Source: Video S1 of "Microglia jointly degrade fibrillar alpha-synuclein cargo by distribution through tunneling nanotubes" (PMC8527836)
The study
The authors give microglia, the immune cells of the brain, fibrils of alpha-synuclein, the protein that aggregates in Parkinson's disease, and ask how the microglia as a population handle them and how the cells fare.

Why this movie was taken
It is part of the basic live-imaging description of microglia after exposure to fibrils. The cells are primary microglia in culture, by the methods from newborn C57BL/6 mice; no mutation or drug is mentioned for this movie. The fibrils are recombinant human alpha-synuclein, broken into short pieces and tagged with a fluorescent dye. Single panel, inverted grey scale: black is alpha-synuclein. The cell bodies carry no separate marker here; matching brightfield images are in a figure. The caption refers to an "upper cell" and a "lower cell". Frame interval, total duration and scale are not given for the file, and no clock is printed.

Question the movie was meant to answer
Where is the alpha-synuclein in these neighbouring microglia, and does its position change over time?

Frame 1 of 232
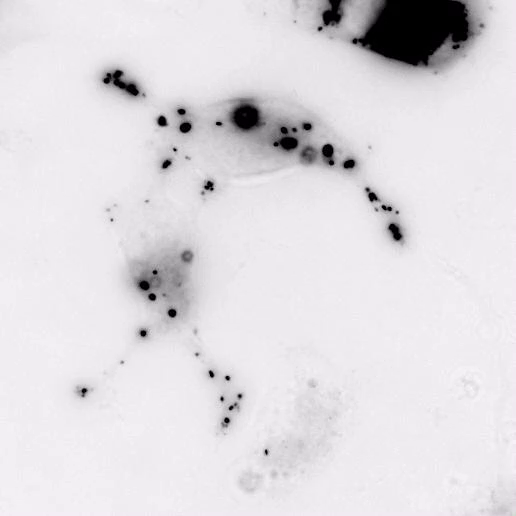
Microglia are the brain's phagocytes. They take up extracellular protein aggregates by endocytosis and phagocytosis and pass them through endosomes to lysosomes, moving these compartments along microtubules. Alpha-synuclein fibrils resist proteolysis, so they tend to linger there, and the movie asks whether the cargo stays where it was stored or changes position within and between neighbouring cells. The label reports the dye on the fibrils, so it cannot by itself separate intact fibrils from digested fragments.

Uptake has already happened, and the load is very uneven. The upper cell holds one large rounded deposit in its body, several smaller ones beside it, and clusters far out in its processes. Their compact, round shapes suggest cargo packed in endolysosomes, though no compartment marker confirms this. The lower cell carries fewer, smaller puncta in its body and two thin processes, plus faint rings that could be weakly labelled vesicles or simply puncta lying out of focus. A further cell nearby is almost empty, while an object at the field edge, perhaps an overloaded cell or a fibril clump, is saturated.

Small clusters lie between the upper and lower cells, and a faint cytoplasmic haze fills the same space, so the two cells probably touch or overlap there. With no membrane marker, this frame cannot show which cell holds these clusters or whether the cells are connected.

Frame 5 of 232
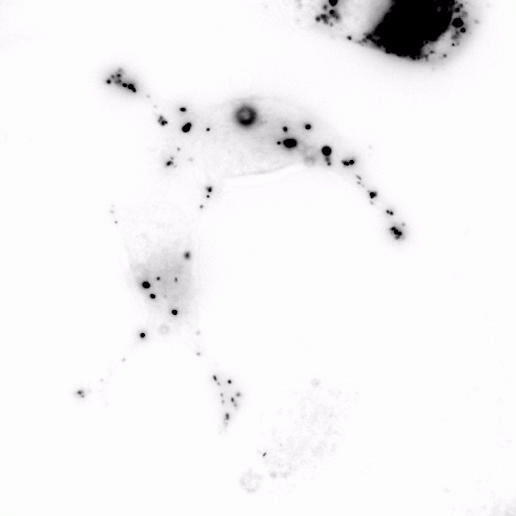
Both microglia keep most of their cargo in place while small compartments shuffle locally. In the gap between the cells, the compact cluster beside the upper cell loosens step by step into a short row of puncta pointing toward the lower cell. This would fit endolysosomes separating and moving along microtubules in a fine process, but no punctum is seen to enter the lower cell, so it is not yet transfer. In the lower cell, one pale ring flips between ring and dense spot before settling as a punctum. At least some rings are therefore compartments moving in depth through the plane of focus, not a separate class of weakly labelled vesicles. Its dense puncta barely move; the heavily loaded compartments are probably less mobile.

The fainter cargo is not evidence of digestion, because signal falls abruptly in all cells and background together, as an exposure or display change would produce. With less saturation, the upper cell's largest deposit shows a paler centre. That would fit a large vacuole with fibrils nearer its rim, but a thick deposit lying slightly out of focus can look the same. The overloaded object now shows separate round puncta at its margin, favouring a cell over a bare fibril clump.

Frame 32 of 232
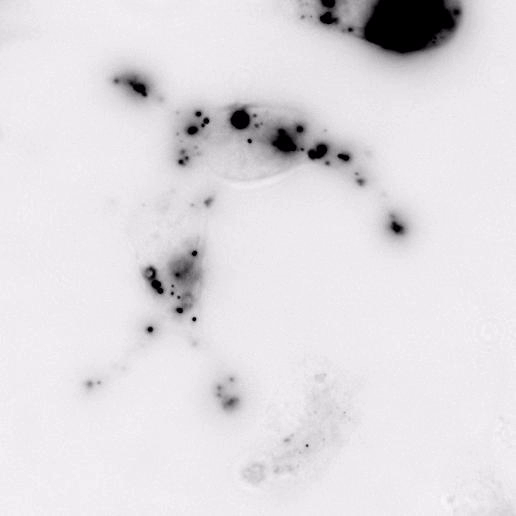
Both microglia are gathering cargo toward their cell bodies while keeping stores at the process tips. In the upper cell, groups on the side nearer the lower cell shift inward, puncta thin out along the opposite process, and compartments at its base crowd into lobed clusters. This fits net retrograde transport, probably dynein-driven, though process retraction could contribute.

In the gap, one punctum leaves the cluster and works its way toward the lower cell, coming close to the edge of its dense cytoplasm. It steps back and forth and turns repeatedly from a sharp dot into a pale disc while its neighbours stay sharp, so it is also moving in depth. A faint edge running up from the lower cell toward the cluster suggests that it travels along that cell's margin. It fades there without a visible entry, so transfer remains unshown. The rest of the cluster re-compacts and then blurs.

The focal plane drifts steadily upward over this interval, blurring the process tips. In the lower cell, the ring beside the dense puncta tightens and gains a strong rim just as this drift peaks, so it need not be receiving cargo. For the same reason the upper cell's largest deposit turns compact and solid without having filled.

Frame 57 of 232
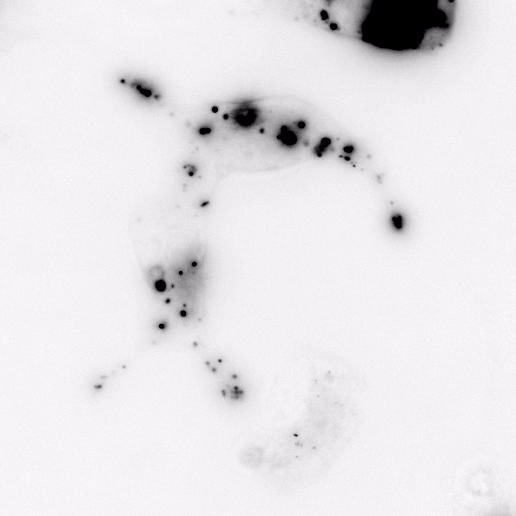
Both microglia keep redistributing cargo within themselves, now in both directions rather than only inward. In the upper cell, puncta near the process base shift toward the largest deposit, while the group facing the lower cell drifts slowly toward that cell. Lysosomes are known to move both ways on microtubules through dynein and kinesin (PMC9452499), which would fit, though cell-shape change could carry the group passively. The cluster in the gap sharpens at the start, then steps a short way back toward the upper cell while a few small puncta appear beside it, and drifts outward again. It makes no net advance, and transfer remains unshown.

The focal plane returns to a lower level in a single step at the start of the interval: process-tip puncta sharpen and the upper cell's largest deposit blurs in the same frame. In the lower cell, the elongated dense puncta become one large round body in that frame too, and the adjoining ring turns pale. Neither change can be read as endolysosome fusion or as loss of cargo. Puncta remain strung along both processes, arguing against wholesale retrograde clearance.

In the overloaded object, the saturated mass recedes from part of the margin, exposing paler, apparently cytoplasmic space; this further favours a cell with rearranging contents.

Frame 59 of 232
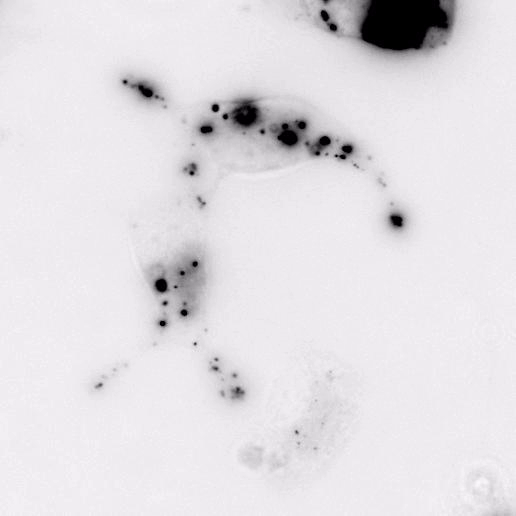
Both microglia keep their cargo in clusters that come apart as readily as they form, so many of these compartments are probably docked together rather than merged. In the upper cell, the lobed mass beside the largest deposit separates into one big body with a distinct small punctum above it and a pale vesicle alongside. The neighbouring clump at the process base also loosens, leaving a round body beside smaller puncta. The separation is already visible in the dimmer intermediate view and persists when the signal returns, so it is not just less saturation. Motors pulling loosely tethered endolysosomes apart could do this, although fission is possible.

In the lower cell, the large round body looks lobed when the signal dims, so it is probably several tightly packed compartments too.

The gap cluster splits into two or three puncta without advancing. The upper cell's margin curves toward it and the lower cell's faint cytoplasm reaches up near it, so which cell owns it is uncertain, and transfer remains unshown.

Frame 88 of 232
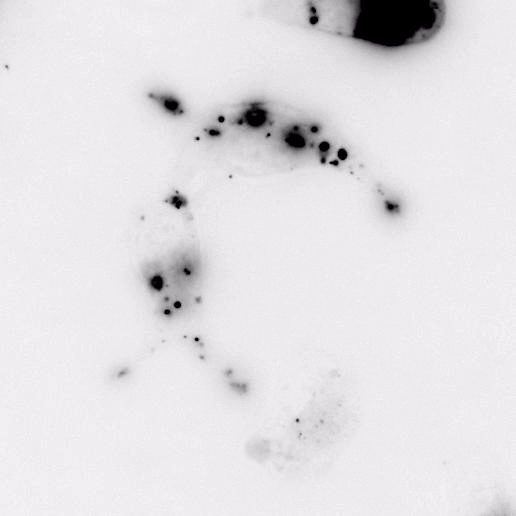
Both microglia draw their peripheral stores inward, and the upper group of gap cargo makes a sustained shift from beside the upper cell toward the lower one. It moves down in small steps while the nearer puncta spread into a short chain and travel up to meet it. One small punctum on the lower cell's side also moves back toward the gap, so traffic runs both ways. The two groups then gather into one compact cluster by the lower cell's faint margin. Motor-driven clustering of endolysosomes could do this, as could one cell retracting or extending a process. A faint band of cytoplasm still joins the cluster to the upper cell, so the cells look connected or overlapping here. Without a membrane marker, a handover between them remains unproven.

The tip deposits of both upper-cell processes and one lower-cell process shift bodyward as units, so process shortening probably contributes alongside dynein transport.

The lower cell's dense round body shows a paler centre with small puncta at its edge after the focus drops in one step, then looks solid again as the focus drifts back up. Its hollow look therefore cannot separate a vacuole from a solid mass seen out of focus; the sharp puncta at its edge are separate compartments.

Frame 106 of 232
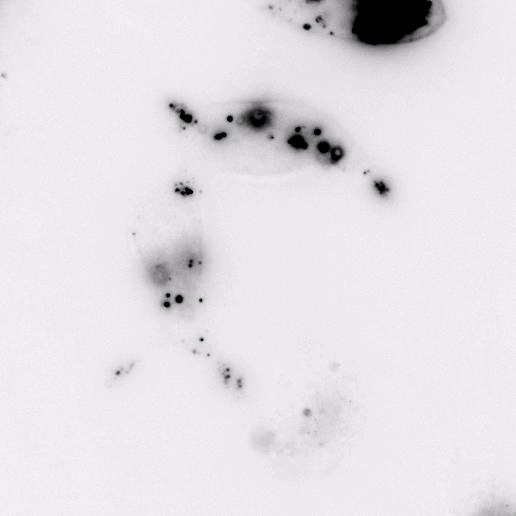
Both microglia keep pulling in their processes, and the cargo in the gap turns back toward the upper cell. The gap cluster makes this shift early and then holds position, which reverses part of its earlier advance and weakens the case for handover. The lower cell's body edges the same way, so the cluster may be partly carried with it. Both tip stores of the upper cell move bodyward as units, supporting process shortening alongside dynein transport.

The plane of focus drops in one step midway: tip and gap deposits resolve into many small puncta while the upper cell's largest deposit blurs. These stores are therefore clustered, separate compartments, probably endolysosomes. The lower cell's dense round body fades to a pale ring at the same moment, so it probably lies above the plane and has not been digested or expelled.

At the upper cell's process base, small puncta crowd against a round body. That body is solid until the focus drops and a pale-centred ring in the very next frame, so the ring is an out-of-focus image and not evidence of a vacuole or of cargo release. The crowding would fit docking, which stays unproven because the puncta may lie at another depth.

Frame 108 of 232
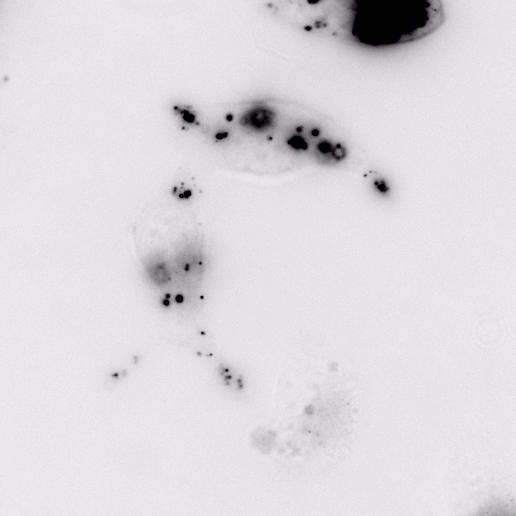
Both microglia hold most cargo in place, with only short-range rearrangement of small compartments. In the upper cell, the ring at the process base stays hollow through the exposure or display change, so saturation does not make the pale centre, but an out-of-focus body would look hollow too. A small punctum now sits against it, which fits docking but does not show delivery. The lobed mass beside it briefly resolves into a large body and a separate punctum, again favouring tethering over complete fusion.

The gap cluster rearranges into a few larger puncta surrounded by tiny ones, just beyond the lower cell's faint rounded margin. It makes no clear advance, so transfer remains unshown. In the lower cell, a punctum at one process base moves slightly bodyward, while compartments in the other process separate, consistent with local motor-driven movement.

In the overloaded object, the dimmer view resolves the seemingly solid mass into many crowded puncta. It is therefore probably a cell packed with separate fibril-laden compartments, not one giant inclusion.

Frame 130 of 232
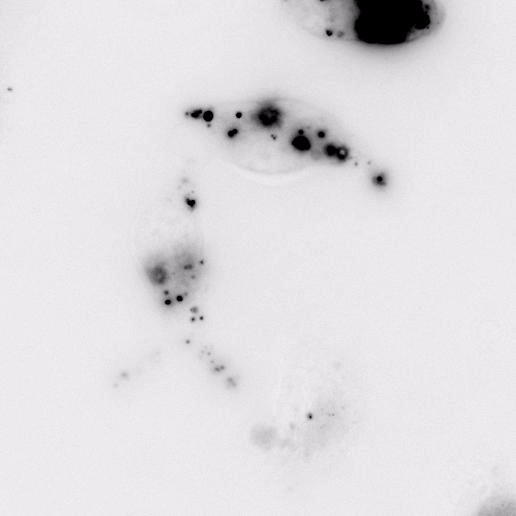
Both microglia again draw cargo bodyward, and the gap cargo resumes its advance toward the lower cell. The main gap cluster compacts and moves to that cell's faint upper margin, leaving paler puncta behind on the upper cell's side. The lower cell's dense puncta barely move, so this advance is not passive carriage by its body. The upper cell's faint cytoplasm now tapers to a narrow neck that ends at the cluster, and the trailing puncta lie along it. The cargo therefore sits where the two cells meet. Motor transport through this narrow contact or process movement could explain the advance; without a membrane marker, entry remains unproven.

The upper cell's gap-side stores, largest deposit and nearby puncta shift together while its opposite end moves less, suggesting contraction mainly from one side. Its tip deposit also resolves into a large round body trailed by smaller ones.

At its other process base, small puncta gather beside the pale-centred body. That body's rim becomes denser and tighter as the focal plane drifts up again, so the change is not evidence of cargo delivery.

In the lower cell, puncta collect at the base of one process as its outer group shifts bodyward, fitting dynein-driven transport.

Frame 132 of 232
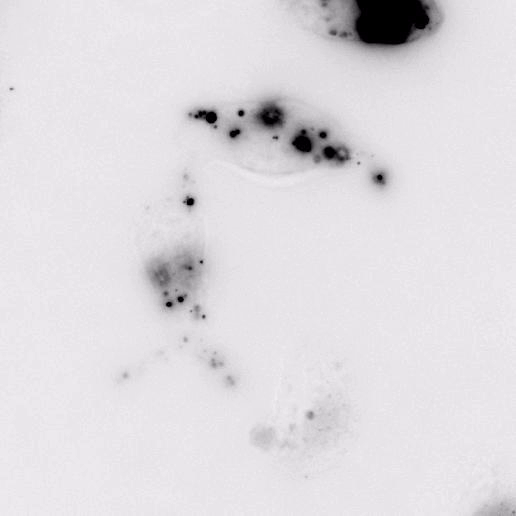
Both microglia mostly hold their cargo in place, and the gap cargo pauses. It tightens into one rounded cluster with tiny puncta at its edge, just above the lower cell, without further advance, so entry remains unshown.

In the upper cell, the elongated tip store on the side nearer the gap loosens into a row of puncta behind the large round body. They stay separate when the signal returns, again favouring docked compartments over a fused one. This end and the largest deposit shift slightly together while the opposite tip barely moves, consistent with one-sided contraction, although the shift is close to field drift.

The pale-centred body at the other process base loses its dense, tight rim. A punctum in the nearly empty cell broadens into a paler disc at the same time, so this is a focus change and not loss of cargo.

In the lower cell, puncta midway along one process bunch slightly bodyward while its outer group stays put, fitting local motor transport rather than shortening of the whole process.

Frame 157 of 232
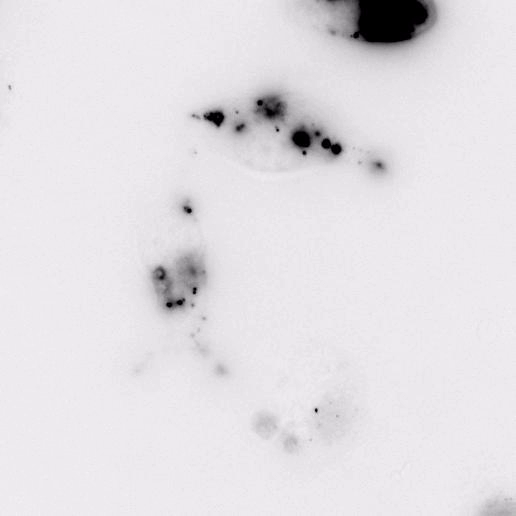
The two microglia draw apart, and the narrow contact between them thins until only a faint thread remains. The upper cell's tapering cytoplasm pulls back from the gap cluster. A few small puncta are strung along the thinning link, and one of them withdraws toward the upper cell. The main cluster stays at the lower cell's tapering upper end and edges slightly toward its body, briefly stretching into a short row. The cargo at the contact is thus divided unequally, most of it remaining with the lower cell. Either this cell already owned the cluster or it received it earlier; no frame shows a punctum crossing a boundary.

In the upper cell, a punctum waits between the tip store and the largest deposit, then crosses in a quick run and stops at the deposit's edge. A brief motor-driven run fits. Docking is unproven, because the punctum is sharp while the deposit is blurred, so the two probably lie at different depths.

In the lower cell, both process stores shift bodyward and new puncta sit beside the dense pair, although their source cannot be traced.

A pale disc in the nearly empty cell sharpens to a point midway, revealing a focus change. The lower cell's newly dense-rimmed ring and the upper cell's solid process-base body therefore need not reflect cargo gain.

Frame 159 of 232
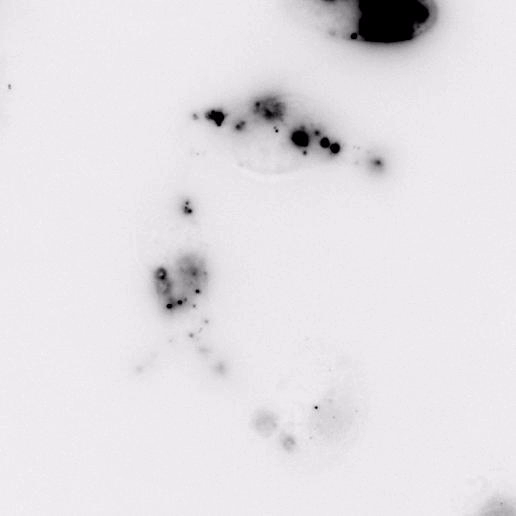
Both microglia hold their main stores in place while small compartments separate and regroup over short distances. The gap cluster opens into three puncta, the smallest on the upper cell's side, without advancing toward the lower cell. Loosely tethered endolysosomes being tugged apart would fit, and transfer remains unshown.

In the upper cell, the solid-looking tip store resolves, when the signal dims, into dense label around a paler centre. It could be a vacuole, a ring of docked endolysosomes, or a body slightly out of focus. The punctum at the largest deposit's edge stays there but fades relative to its neighbours; this could be a focus shift or fusion, and does not prove delivery.

In the lower cell, a pair of puncta beside the dense stores appears as one, by overlap or fusion. The adjoining ring stays hollow throughout, which does not settle whether it is a vacuole, because its rim has followed the focal plane. Puncta in one process jostle without a shared direction, so the bodyward drift pauses.

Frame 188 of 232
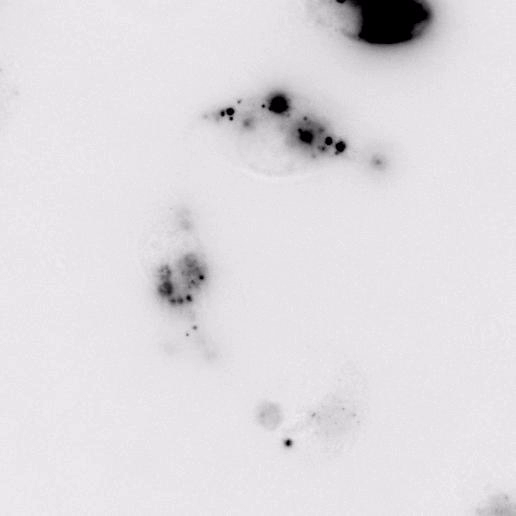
The microglia are now visibly apart, and both keep drawing their process stores bodyward. The faint thread that joined the upper cell to the gap cluster is no longer detectable. The punctum that withdrew with the upper cell drifts to its margin and fades, while the cluster stays with the lower cell and moves steadily closer to its body. It then blurs and pales, so this is neither proven delivery nor digestion.

In the lower cell, the blurred deposits at both process ends move closer to the body together, while the puncta along the lower edge of the body re-sort into a short arc. Process shortening probably contributes alongside dynein-driven transport. The upper cell's tip store nearest the gap also shifts inward, and its packed mass gives way to smaller round bodies with satellite puncta, again favouring docked compartments over a single inclusion.

The focal plane is probably rising, because the upper cell's largest deposit and the nearly empty cell's pale disc sharpen as the gap cargo blurs. The deposit's new solidity and the late diffuseness of the mass by the opposite process base therefore need not mean gain or loss of fibrils.

The lower cell's hazy masses partly resolve into crowded puncta, so many separate endolysosomes probably make up its store.

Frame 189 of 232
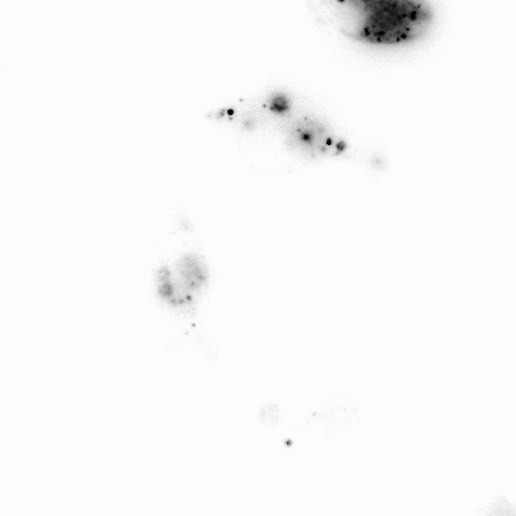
Both microglia hold their cargo essentially in place, and the sudden paling affects all cells and background together, so it reflects exposure or display rather than digestion or release. In the upper cell, the largest deposit shows mottled label, densest on the side facing the cell body, so its solid look was saturation. Now that it is sharper it is smaller and has no clear hollow centre. It is better explained as a crowd of packed compartments than as one large vacuole lined with fibrils. The outermost body in the process away from the gap is also mottled, while its neighbour stays dense. At the opposite tip, one very dense body sits among much weaker satellites, so even adjacent compartments carry unequal loads.

In the lower cell, the arc of puncta keeps its order. A punctum at the body's edge fades relative to its neighbours, which could be a short movement out of focus. The gap cargo remains a faint blur above this cell without advancing, so transfer remains unshown.

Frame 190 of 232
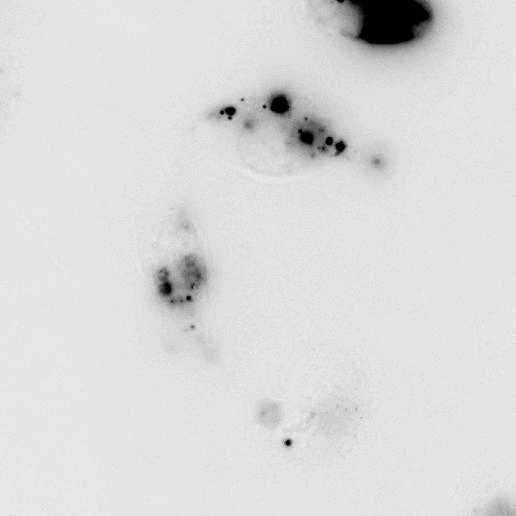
Both microglia keep their cargo where it was; signal returns in all cells and background together, so the darker deposits are not new uptake. In the upper cell, the largest deposit's patchy interior is again hidden by saturation, and the tip body looks larger only because a weaker neighbour merges with it. The lower cell's arc of puncta keeps its order.

The restored faint cytoplasm shows how the cargo is laid out. In the upper cell, deposits border a broad, rounded, cargo-poor region, and in the lower cell they form a U around a paler centre. Either space could be the nucleus, which would exclude endolysosomes, but neither is labelled.

The blurred gap cargo lies within the lower cell's tapering upper end, between its faint margins, with empty-looking space before the upper cell's curved edge. This strengthens the view that it now sits in the lower cell, although an unseen thin process cannot be excluded, and where it came from remains unproven.

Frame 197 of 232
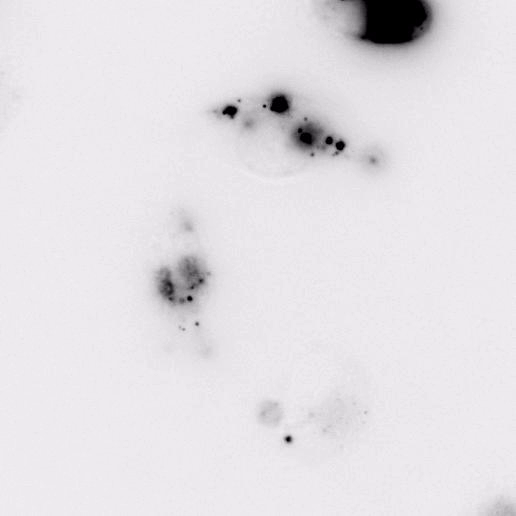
Both microglia keep their main cargo in place while small compartments make short, quick moves around these stores. In the lower cell, a punctum appears abruptly between the body and its lower process, lingers, and is later seen only farther out; small puncta also appear at the body's outer edge. Short motor-driven runs fit, but neither source can be traced. The dense body on one side of its U-shaped store pales and darkens again from frame to frame. This flicker fits crowded compartments shifting in depth; it is not a lasting loss and does not show digestion.

In the upper cell, satellites beside the dense tip body on the gap side first string outward, then draw back into a compact lobed mass. Tethering fits, and fusion is unshown. The blurred deposit at the opposite tip edges slightly bodyward.

The gap cargo hovers in the lower cell's upper end without sustained advance, so its origin and any transfer remain unproven.

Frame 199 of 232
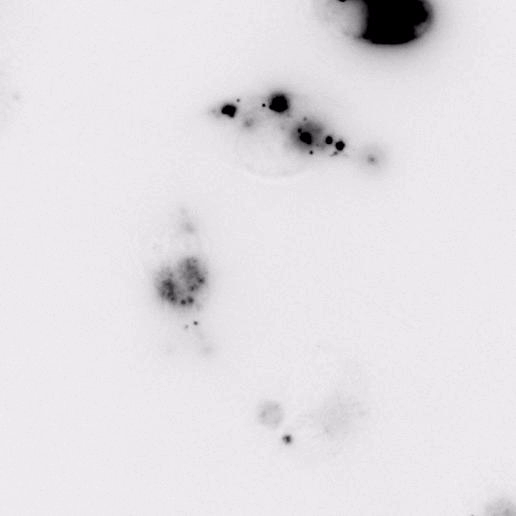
Both microglia keep their cargo in place, with only small adjustments among their lower compartments. The useful evidence is cell layout. When the signal dims everywhere, the upper cell's rounded cargo-poor region shows a nearly closed oval rim with the deposits gathered along its upper side. A nucleus excluding endolysosomes fits well, though a large unlabelled vacuole remains possible. The curved line I called this cell's edge may therefore be the border of that compartment, leaving the cell's true margin toward the gap uncertain.

The lower cell's tapering upper end also shows faint margins and pale small vesicles around the gap cargo, which supports its location there; transfer remains unshown.

In the lower cell, a pair of process puncta gives way to one slightly nearer the body, consistent with local transport or focus. One dense arc punctum pales and the right-hand mass looks more granular, but puncta in the nearly empty cell soften too, so focus is likelier than digestion.

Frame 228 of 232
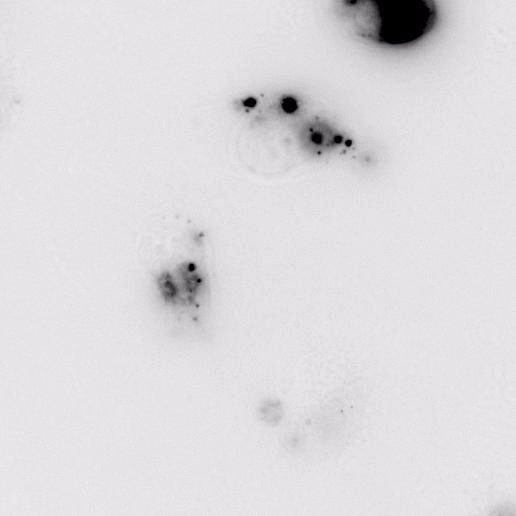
Both microglia keep compacting their cargo. The upper cell's gap-side tip store moves bodyward in small steps and gathers from a string of satellites into a rounder mass, while the blurred deposit in the opposite process edges inward. The largest deposit and its neighbours shift away from the gap, but the oval cargo-poor region stays nearly still. The stores therefore slide past it rather than being carried by the whole cell; process shortening plus microtubule transport would fit, and a nucleus remains its likeliest identity.

In the lower cell, the upper-end cargo drifts sideways and slightly bodyward, sharpening into separate puncta. Tiny puncta appear along this end's curved margin, strengthening its assignment to the lower cell, though its origin remains unproven. A pale-centred ring in the body becomes a dense spot while the arc puncta fade. The nearly empty cell's sharp punctum meanwhile broadens into a disc, so these changes probably include a focus shift and do not show filling or digestion.

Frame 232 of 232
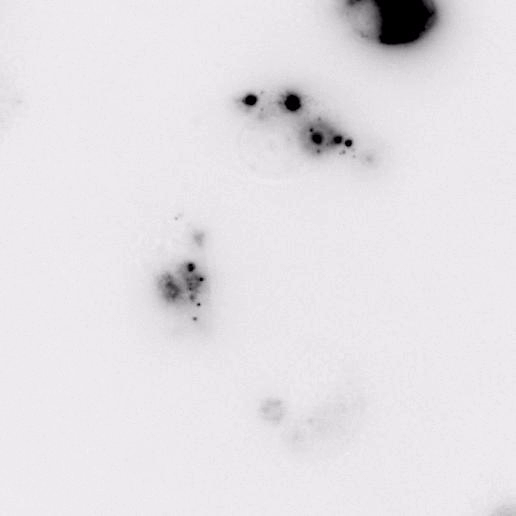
Both microglia end the movie still holding their fibril cargo, with only short-range movement inside each cell. In the upper cell, the largest dense body edges away from the rounder gap-side tip store, while the cluster on the other side of the oval region stays put. Its deposits therefore move independently, as separately tethered or motor-driven endolysosomes would.

In the lower cell, a punctum in the body shifts slightly outward and the dense body above it looks lobed, again fitting docked compartments. The upper-end cargo loses its sharp punctum and becomes a faint blur as tiny margin puncta come and go. Focus or brief movement explains this better than digestion, especially as sharp puncta also vanish from the nearly empty cell.

Over the whole movie, alpha-synuclein changes position mainly within cells, with repeated bodyward gathering. Cargo that began beside the upper cell gathered at the contact between the cells and stayed with the lower cell when they drew apart. It probably ends inside the lower cell, but crossing is never directly shown.

